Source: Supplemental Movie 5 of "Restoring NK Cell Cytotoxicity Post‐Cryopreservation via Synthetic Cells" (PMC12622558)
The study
The authors culture primary human natural killer (NK) cells with or without activated T cells, then test how they move and how they act on tumour cells in flat culture and in 3D collagen.

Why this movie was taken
It is a 3D killing assay. K562-pCasper human leukaemia cells (targets) are embedded in 2 mg/mL collagen; NK cells are added from above, 2.5 per target. Left panel (NK): NK cells that had been cultured alone. Right panel (Iso NK): NK cells magnetically isolated (CD56 beads) from co-culture with bead-activated T cells. Targets carry pCasper, a GFP-RFP FRET reporter cut by caspases: intact targets look yellow-orange in the overlay, apoptotic ones turn green, and necrotic ones lose fluorescence. No fluorescent label is mentioned for the NK cells. Fluorescence is overlaid on a grey transmitted-light image; 20x objective. The methods give one image every 20 min for 40 h, the results text 36 h; no clock is printed. Scale bars 40 µm.

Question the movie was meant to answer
What happens to the target cells over time in each panel, and does it differ between the two NK preparations?

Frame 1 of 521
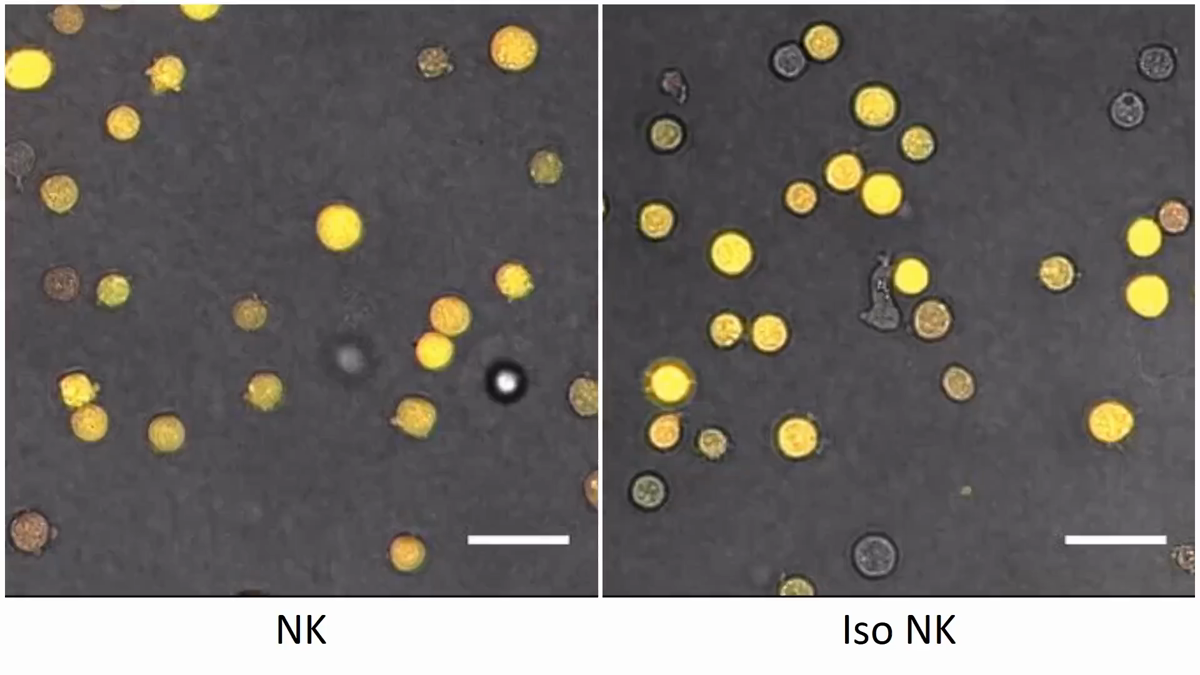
K562 leukaemia cells sit fixed in collagen while NK cells, added from above, must crawl down through the fibres to reach them. K562 cells lack surface MHC class Ia, the ligands for inhibitory receptors that restrain NK cells (PMC6352444). On contact, an NK cell normally forms a synapse and releases perforin and granzymes. Granzyme B and the caspases it activates drive apoptosis, and caspase cleavage of pCasper relieves its FRET. A strong perforin hit can instead rupture the membrane, so the reporter leaks out. The assay therefore tests both infiltration and killing, and whether prior culture with activated T cells improves either.

At the start, most targets in both panels are round and carry largely uncleaved reporter, so killing has barely begun. Their brightness varies widely, probably through uneven expression, so a dim cell is not necessarily dying. A few have small surface protrusions, which alone do not show apoptosis. In the Iso NK panel, an elongated, unlabelled cell lies against a bright target. It is about 30 µm long with a body nearly as wide as a K562 cell, large for an NK cell, so a spread, non-expressing or very dim target is at least as likely. Several round, unlabelled cells there are as large as K562 cells and may be non-expressing or already dead targets. No comparable elongated cell is evident in the NK panel.

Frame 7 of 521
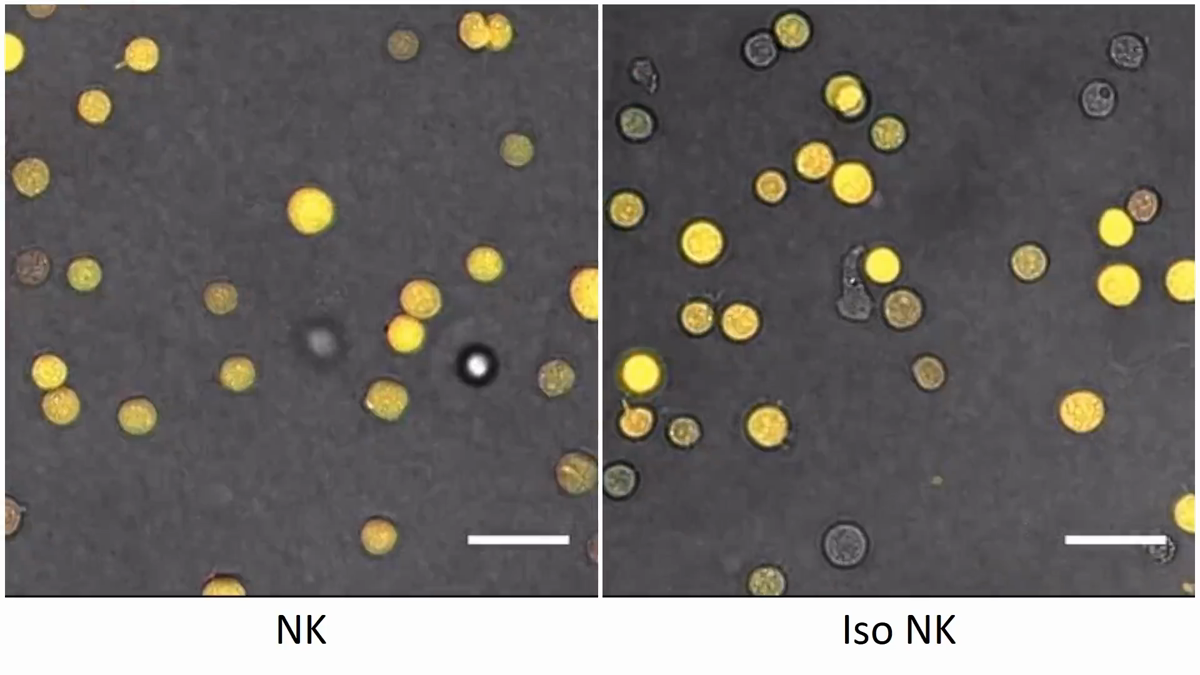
Most targets survive this short interval, and at least one is probably proliferating. In the NK panel, a large K562 cell near the top has become two smaller, touching cells that both keep uncleaved reporter, which fits division; leukaemia cells keep cycling until they are killed. Several neighbours there have lost their surface protrusions and become smoother without showing cleavage. Reversible actin-driven blebbing, perhaps from handling or embedding, would explain this better than apoptosis.

In the Iso NK panel, the elongated unlabelled cell stays against the same bright target, which remains round and uncleaved. Whatever this large cell is, its contact has not triggered detectable caspase activity. Another target, farther up, now shows a smaller, brighter disc inside a dimmer outline. This could be division along the viewing axis, overlapping cells or early shrinkage. The shared displacement of cells is sample drift, not migration. Neither NK preparation yet shows a clear killing advantage.

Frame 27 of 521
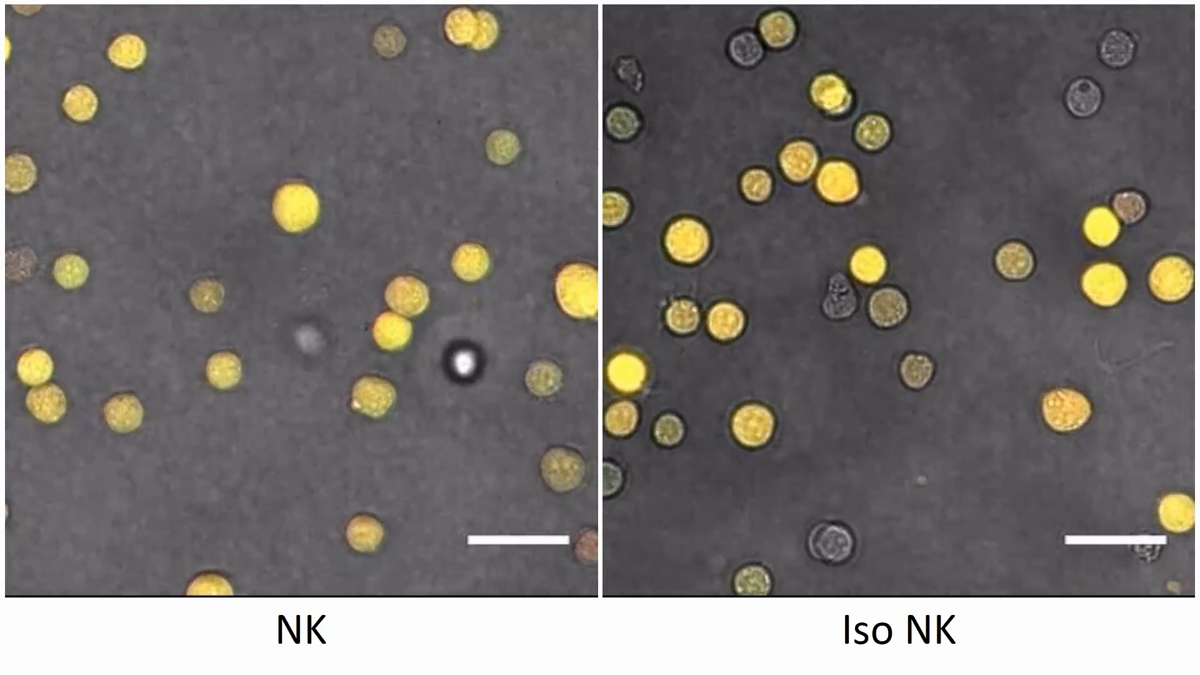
The targets still resist or have not yet been attacked: in both panels almost all stay round with uncleaved reporter, so neither NK preparation has a visible killing advantage.

In the Iso NK panel, the unlabelled cell beside the bright target is alive and remodelling. It pulls in its long extension early in the interval, then stays compact between two targets. Retraction by actomyosin contraction is likely, but the cell barely travels and neither neighbour activates caspases. If it is an NK cell, this contact has not yet delivered an effective hit.

A large, round unlabelled cell lower in that panel briefly shows a line across its middle, then rearranges into what looks like overlapping discs. Division of a non-expressing K562 cell would fit, as would blebbing or an overlying cell; "already dead" now seems less likely for this one. The target with the disc inside its outline changes contour but keeps uncleaved reporter, favouring division or overlap over apoptotic shrinkage.

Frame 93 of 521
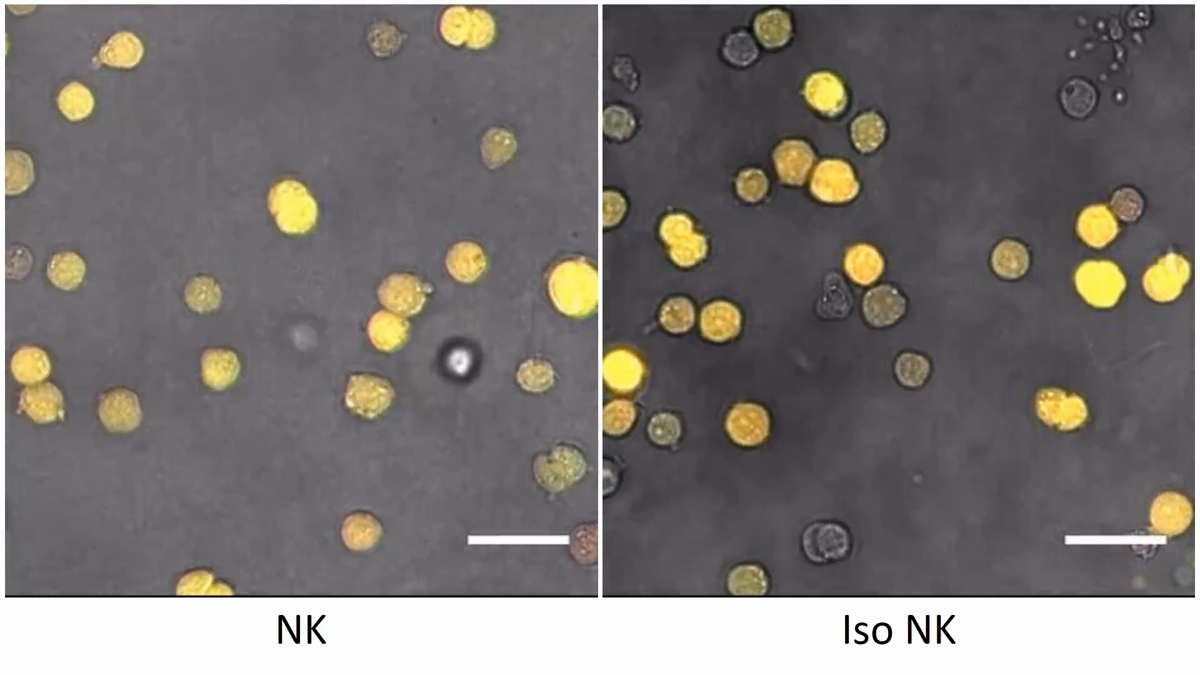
K562 leukaemia cells are still proliferating faster than they are visibly being killed. In the Iso NK panel, a target at the right edge splits first into two touching cells, a large target left of centre follows about 40 min later, and another on the right becomes paired late. In the NK panel, a large bright target becomes two-lobed, probably by division. All keep uncleaved reporter, so this is not apoptotic fragmentation.

The first likely death is in the Iso NK panel: late and abruptly, a round unlabelled cell near the upper right is replaced by scattered particles much smaller than a lymphocyte. Rupture or apoptotic break-up would fit. Without reporter, neither its identity nor its death mode can be read, and an NK attack is only a guess.

The unlabelled cell between two targets sends out a long process, then retracts it without travelling far. It is still remodelling, but its neighbours show no caspase activation.

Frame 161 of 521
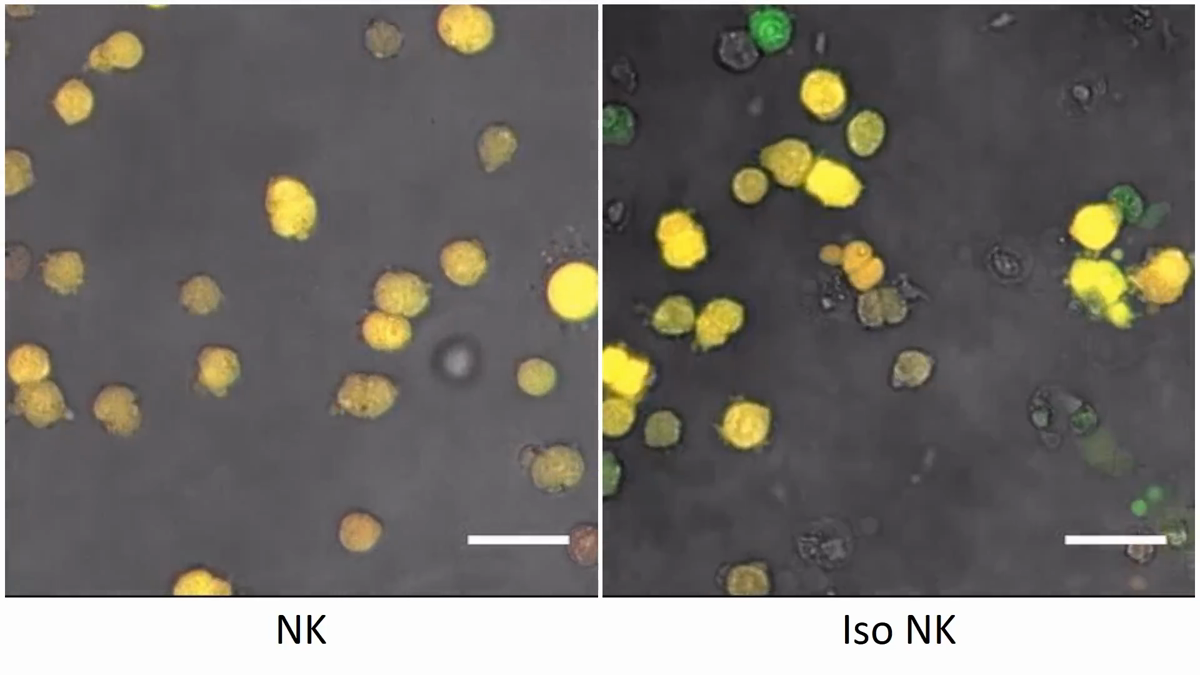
NK-cell attack probably begins here in the Iso NK panel, where slender unlabelled cells, likely infiltrating NK cells, now appear among the targets. The first caspase activation is at the left edge, about 8 h in: a dim target acquires cleaved reporter within one 20-min step and loses most of it by the next. One slender cell touches the divided pair at right; the pair blebs, and over 40 min both cells lose most of their reporter, leaving pale, faintly cleaved remnants, as expected if perforin-driven lysis overtakes apoptosis. Another meets a dim target farther up, which shows cleavage 20 min later, fitting granzyme-triggered caspase activity. The top target converts but keeps its shape. A central-right target becomes a pale ghost, the lower-right target sheds cleaved bodies and largely disappears, and two round unlabelled cells collapse. The brightest target starts blebbing.

The large unlabelled cell followed earlier turns faintly reporter-positive, then breaks up, so it was probably a dim target. Its dim neighbour looks newly divided.

In the NK panel, almost all targets stay intact; debris beside one bright target is the only hint of death. Iso NK cells now show the clear advantage, though infiltration and killing per contact cannot yet be separated.

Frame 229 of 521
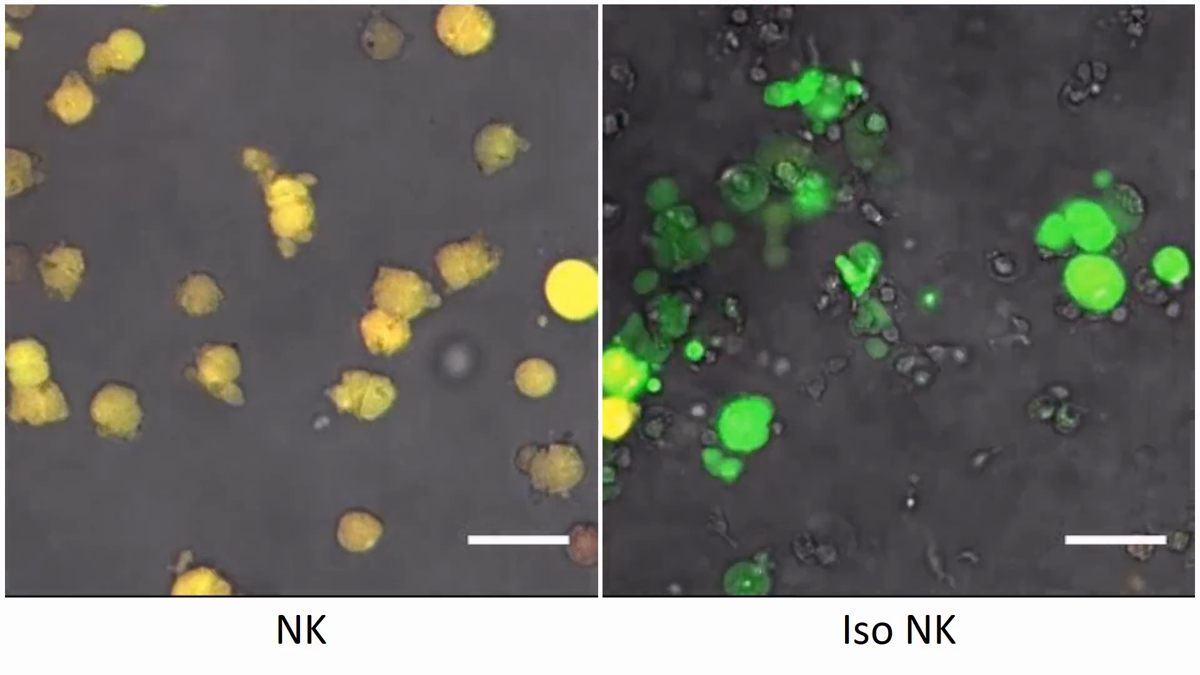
Killing becomes a rapid wave in the Iso NK panel: over about five hours caspases switch on in some fifteen targets, leaving only the bright cells at the left edge with substantial uncleaved reporter, and one of these has cleaved blebs. The central bright target and a bleb of a left-edge cell convert first. Death then spreads through the upper cluster, the top target and the right-hand cells; a bright lower target resists until nearly the end. At the right edge one cell of a divided pair converts over an hour before its partner, so sisters are hit separately. Most conversions finish within one or two 20-min steps, as expected from self-amplifying caspase activation, but the largest right-hand cell loses RFP signal gradually over hours, suggesting a weaker or incomplete response.

Many small unlabelled cells, probably NK cells mixed with debris, now surround the dying targets. Serial killing or continued arrival could explain the wave, but individual killers cannot be followed. Several targets bleb and fade into weakly cleaved ghosts, suggesting membrane leakage after apoptosis; the right-hand cells instead become smooth, swollen and brightly cleaved, so they still retain reporter.

In the NK panel, targets keep uncleaved reporter. Several grow protrusions, and the two-lobed cell blebs strongly late; this may be early damage or reversible contractility, but not yet detectable caspase activity.

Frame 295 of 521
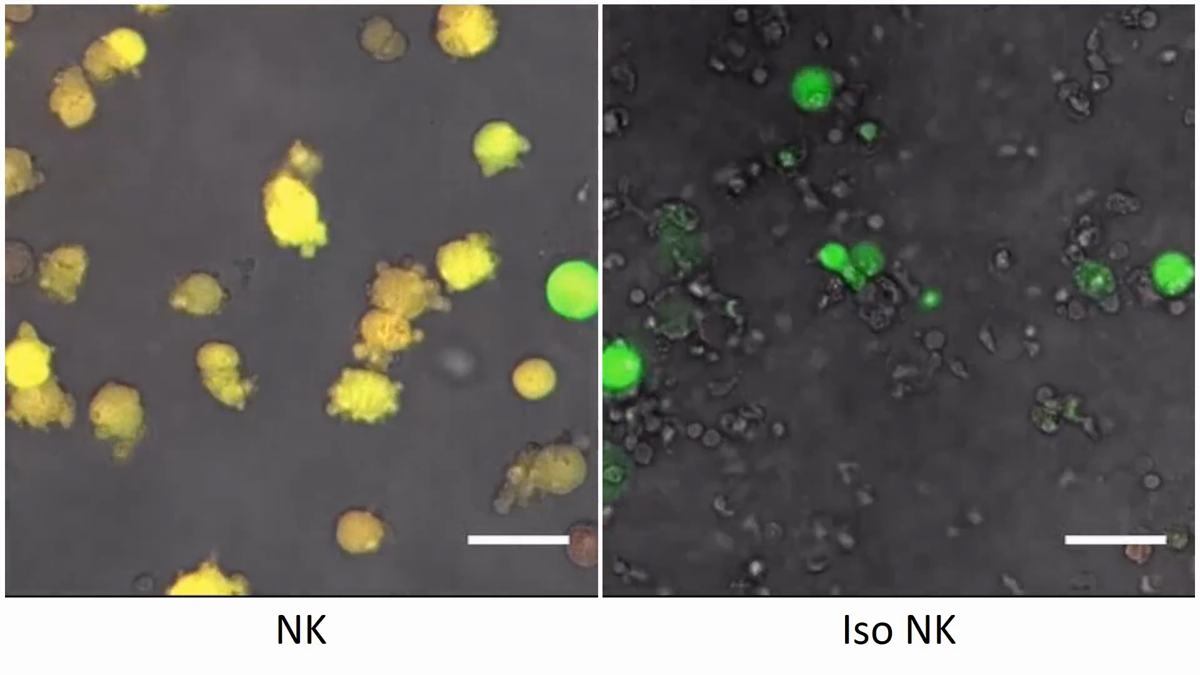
Iso NK targets pass from apoptosis into membrane failure, and the last targets there with substantial uncleaved reporter convert. The lower bright left-edge cell activates caspases and blebs in the first half of the interval, while its neighbour loses uncleaved reporter slowly; later only one rounded, cleaved body remains there. The bright lower target and two of the swollen right-hand cells each lose nearly all reporter within one 20-min step, leaving at most faint remnants, whereas the right-edge cell still holds its reporter and the upper cluster fades more gradually. This fits secondary necrosis, with cleaved reporter leaking out once the membrane fails, though fresh perforin hits could hasten it. Small unlabelled cells now cover about twice as much of the gel and change position from image to image, so many are probably live, motile NK cells with few targets left here.

In the NK panel, one caspase activation becomes clear: the smooth target at the right edge loses RFP signal within about 40 min while keeping GFP, without blebbing or a visible killer, so slow NK attack and spontaneous death both remain possible. The upper-right target looks more cleaved because its GFP rises faster, but its RFP does not fall, so caspase activity there is unproven. Other targets bleb and brighten with both reporter halves intact, which fits growth rather than apoptosis.

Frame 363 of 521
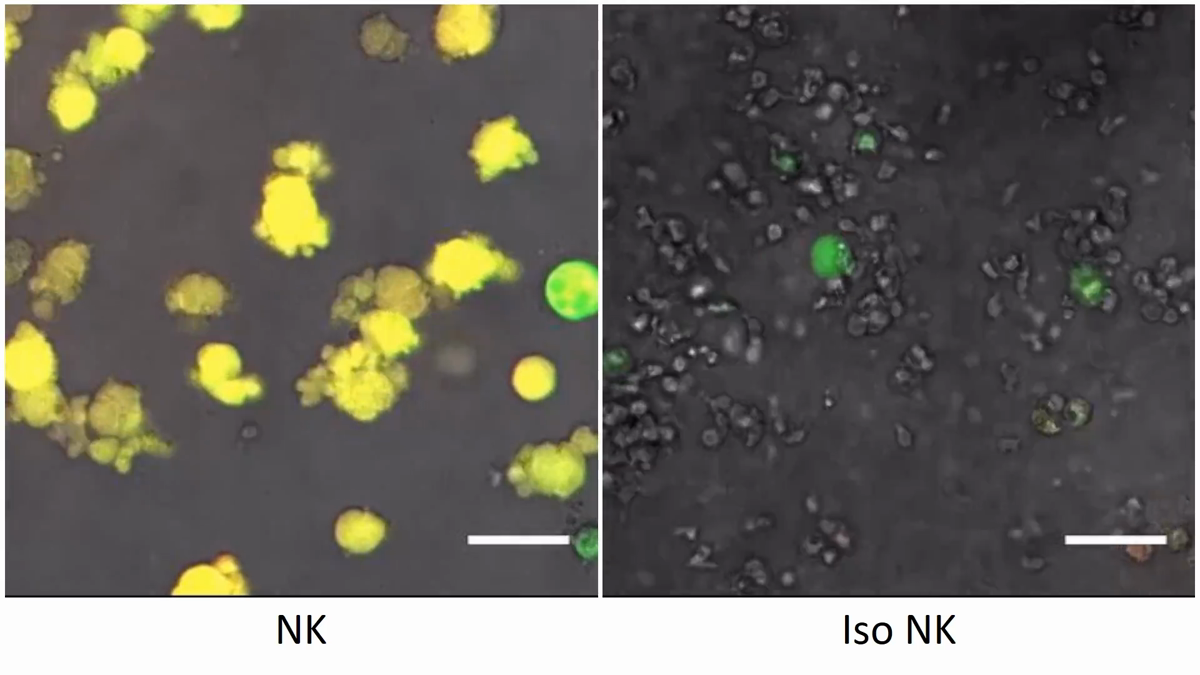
Iso NK targets complete secondary necrosis: the bright, rounded, caspase-positive bodies lose membrane integrity and their cleaved reporter leaks out. The top body vanishes first; those at the left and right edges hold steady, then disappear in the same 20-min step around mid-interval, as expected from rupture. The central remnant stays compact until late, then becomes larger and dimmer, probably swelling before it lyses. Small unlabelled cells keep increasing and gather in clusters around the remains. They are probably NK cells mixed with debris, still arriving, dividing or held near their victims.

In the NK panel, K562 targets keep growing: the area carrying uncleaved reporter increases by nearly half, and cells bleb, enlarge and become lobed. Many look slightly more cleaved, but RFP signal rises rather than falls, so new reporter synthesis, with RFP nearing the top of the display range before GFP, explains this better than weak caspase activity. One true conversion occurs: a dim target at the lower-right corner loses RFP while GFP rises late on. The right-edge target develops dark, vacuole-like patches yet keeps its cleaved reporter, so it is apoptotic but not yet lysed. No NK contact explains either death, leaving spontaneous stress possible.

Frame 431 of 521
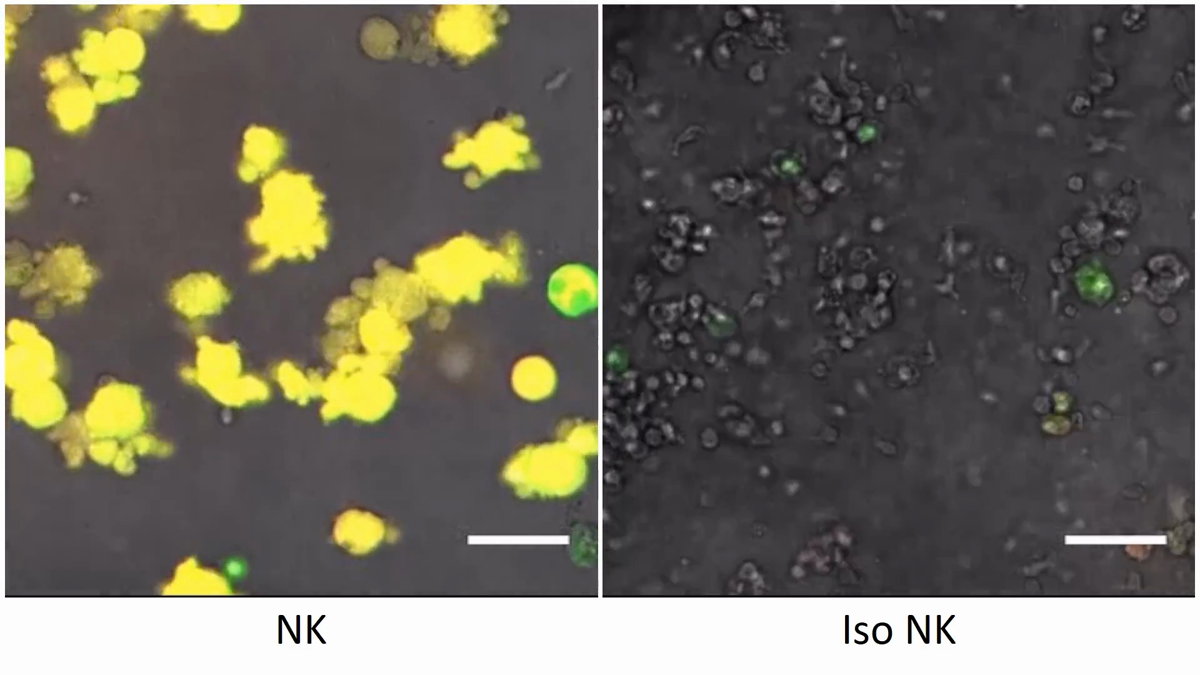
The NK panel's targets largely remain viable and keep expanding, while Iso NK cells have almost no intact targets left. Most NK-panel K562 cells keep uncleaved reporter and brighten in both reporter halves, probably through continued synthesis and growth; the lower-right target gains as much RFP as its brighter neighbours, so it is not progressing to apoptosis. Many cells now saturate the display, so slight cleavage could be hidden. The central cells remodel actively: one pushes out a long protrusion late, then retracts it, and lobes from a neighbour extend away as a chain. Without loss of RFP, actomyosin-driven blebbing explains this better than apoptosis.

Death there stays sporadic. Lobes beside the bottom target, uncleaved until then, switch to cleaved reporter in one 20-min step and shrink to a small remnant, while the target itself stays uncleaved. The lower-right-corner cell dims, consistent with leakage, but the right-edge apoptotic cell still holds reporter. Occasional slender unlabelled cells, possibly NK cells, appear without visible engagement.

In the Iso NK panel, the central swollen remnant loses its reporter abruptly in the first half of the interval, supporting final lysis. Unlabelled cells keep rearranging, many elongated, so some NK cells probably remain motile after killing.

